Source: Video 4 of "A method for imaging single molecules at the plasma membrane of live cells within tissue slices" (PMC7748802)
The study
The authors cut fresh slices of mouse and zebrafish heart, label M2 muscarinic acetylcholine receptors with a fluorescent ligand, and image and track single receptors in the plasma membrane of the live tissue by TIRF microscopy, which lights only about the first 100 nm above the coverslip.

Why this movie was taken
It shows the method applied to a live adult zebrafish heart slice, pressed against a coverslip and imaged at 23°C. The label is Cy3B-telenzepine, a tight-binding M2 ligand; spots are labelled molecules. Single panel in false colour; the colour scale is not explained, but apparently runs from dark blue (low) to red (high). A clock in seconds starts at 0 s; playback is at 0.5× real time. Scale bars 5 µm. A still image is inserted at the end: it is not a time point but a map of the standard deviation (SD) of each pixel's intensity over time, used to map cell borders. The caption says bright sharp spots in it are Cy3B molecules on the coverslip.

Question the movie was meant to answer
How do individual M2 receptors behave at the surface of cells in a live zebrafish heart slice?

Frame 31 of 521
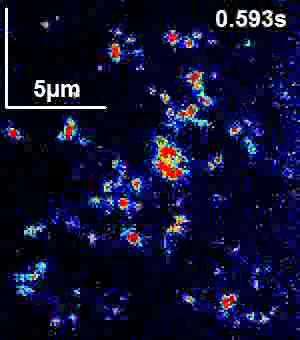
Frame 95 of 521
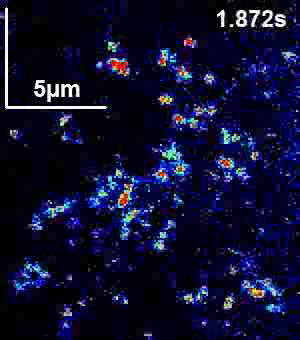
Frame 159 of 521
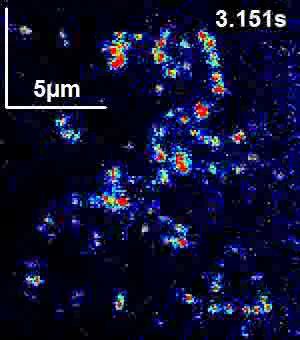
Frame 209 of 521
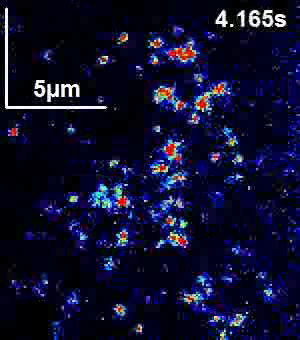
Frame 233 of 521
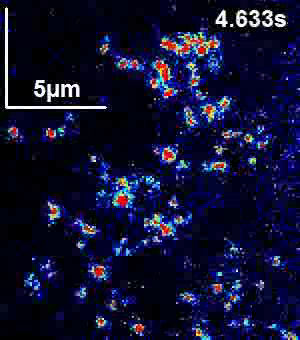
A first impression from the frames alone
Labelled receptors occupy a slender strand out to its far end, and the strand's signal is graded. Seen: the SD map shows a strand about 8 µm long, narrow and stronger near the central island, wider and weaker at its far end. Single frames show labelled spots at the far end at about 0.58-1.44 s and again near 4.06-4.34 s, so the strand is not a static autofluorescent fibre. Known: presynaptic M2 receptors occur on autonomic nerve endings, and fibroblasts also make slender processes. Inference: this may be a thin process carrying mobile M2 receptors that tilts away from the glass or widens into an ending. Receptors in such a process would diffuse almost in one dimension, a geometry the notes do not consider. The strand may also only pass beneath or beside the central island without belonging to it.

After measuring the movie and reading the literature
Heart receptors diffuse along a slender nerve-like strand
In one strand of one live zebrafish heart slice, labelled M2 receptors move mainly lengthwise along the thin part and spread sideways where the far end widens; the strand may be a nerve fibre, as the source paper's text about this movie suggests, but its identity is untested.

What cannot be tested here comes first. No marker, ligand block or TIRF-angle series accompanies this movie, so whether the strand is a nerve, whether its label is specific and how high it lies are open. Everything below concerns one strand in one slice.

The strand is real. It is 8.4 µm long, 300-400 nm wide at optical resolution for most of its length and 750-800 nm at the far end, in both halves of the recording. A kymograph shows labelled molecules wandering along all of it, while the outer flanks are almost empty. It is not a static fibre.

I tracked spots and split their movement. In the thin part 76 of 91 tracks moved more along than across; on islands the same narrow band gave 132 of 204, since a band itself truncates sideways motion. The size of the difference is decisive: ratio 4.9 (3.6-6.5) against 1.2-1.8, and 3.5 (1.9-5.9) in a wider band. In the last micrometre the wide-band ratio is 0.87 (0.61-1.21, 45 tracks), so motion there is roughly isotropic, with the caution that so short a region also truncates lengthwise motion.

The grading is mostly a matter of width. Receptor density does not fall steadily, while spot positions spread sideways to 263 nm; single-spot dimming is within error. Tilt is therefore not shown. A flare and an overlapping faint footprint remain equally compatible.

Two of my tests failed their controls. Simulated tubes in Video 6 gave correct narrowing across but inconsistent values along, so the along-axis D of 0.65 µm2/s (0.42-0.91) shows no sign of slowing but is not a measurement to rely on. Tracks crossing into the central island exceeded chance, but so did tracks between the strand and a separate neighbour, so membership stays undecided.

The central biology is in the source paper. It says nerve and muscle are both apparent in Video 4, reports similar innervation in zebrafish, and explains fibre motion by near one-dimensional geometry, plotted for mouse in Fig. 5 and simulated in Fig. 6. The reader's remark that this geometry was not considered holds for the notes only. Renner and colleagues gave the along-axis method. Zebrafish intracardiac neurons express chrm2a, which makes nerve plausible; a stromal process remains possible.

What is left as new is small: a direct along/across split for this strand, consistent with the authors' explanation, and a widened end that I did not find described.

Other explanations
Cell type (exclusive). Fibroblast, telocyte or endothelial process, 20%: telocyte processes have thin segments and dilations (abstract); nothing measured argues against. Process or fold of the central island's own cell, 20%: for, the strand tapers into that island's corner, and junction crossings (5-8 tracks) match crossings within the strand (2-9) and exceed time-shifted data (1.0-1.8); against, the negative control, strand against a separate neighbour, also exceeded its shifted level (4 against 0.7), so undecided. The paper says receptors do not move between nerve and myocyte.
Far end (separate question). Tilt out of the TIRF field alone, 15%: would dim spots, which is not established, and does not itself double sideways scatter or make motion isotropic. Overlap with another faint footprint, 30%: fits the isotropic motion equally well and cannot be excluded.
Artefact. Static autofluorescent fibre, under 1%: spots move. Coverslip dye or drift, under 1%: stuck spots stay put and drift is far below 8 µm.

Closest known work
PMC7748802 (source; passages and figures read): the nearest. Same movie, nerve named, 1-D geometry explained and simulated. Left as new: along/across split for one zebrafish strand, and its widened end with nearly isotropic motion.
PMC3183067 (passages read): diffusion on tubular membranes; along-axis displacement gives the true D. Same method; simulations, model tubes and cultured neurites.
PMC3605596 (passages read): M2 receptors by TIRF in mouse slices; no nerve fibres in the passages found.
PMC11618350 (passages read): zebrafish intracardiac neurons express chrm2a, most are cholinergic in the sinoatrial plexus; supports plausibility only.
PMC4224550 (abstract only): telocyte processes, the rival.

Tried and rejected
Static fibre and coverslip dye. Random detections. Band truncation as sole cause of the anisotropy. Single-spot dimming at the far end: first taken as real, withdrawn because intervals overlap. 'Not slowed' as a firm claim: withdrawn because simulated tubes gave inconsistent along-axis values. Continuity with the central island: undecided because the negative control failed. Intensities come from inverting an unlabelled, saturating colour scale in compressed video.

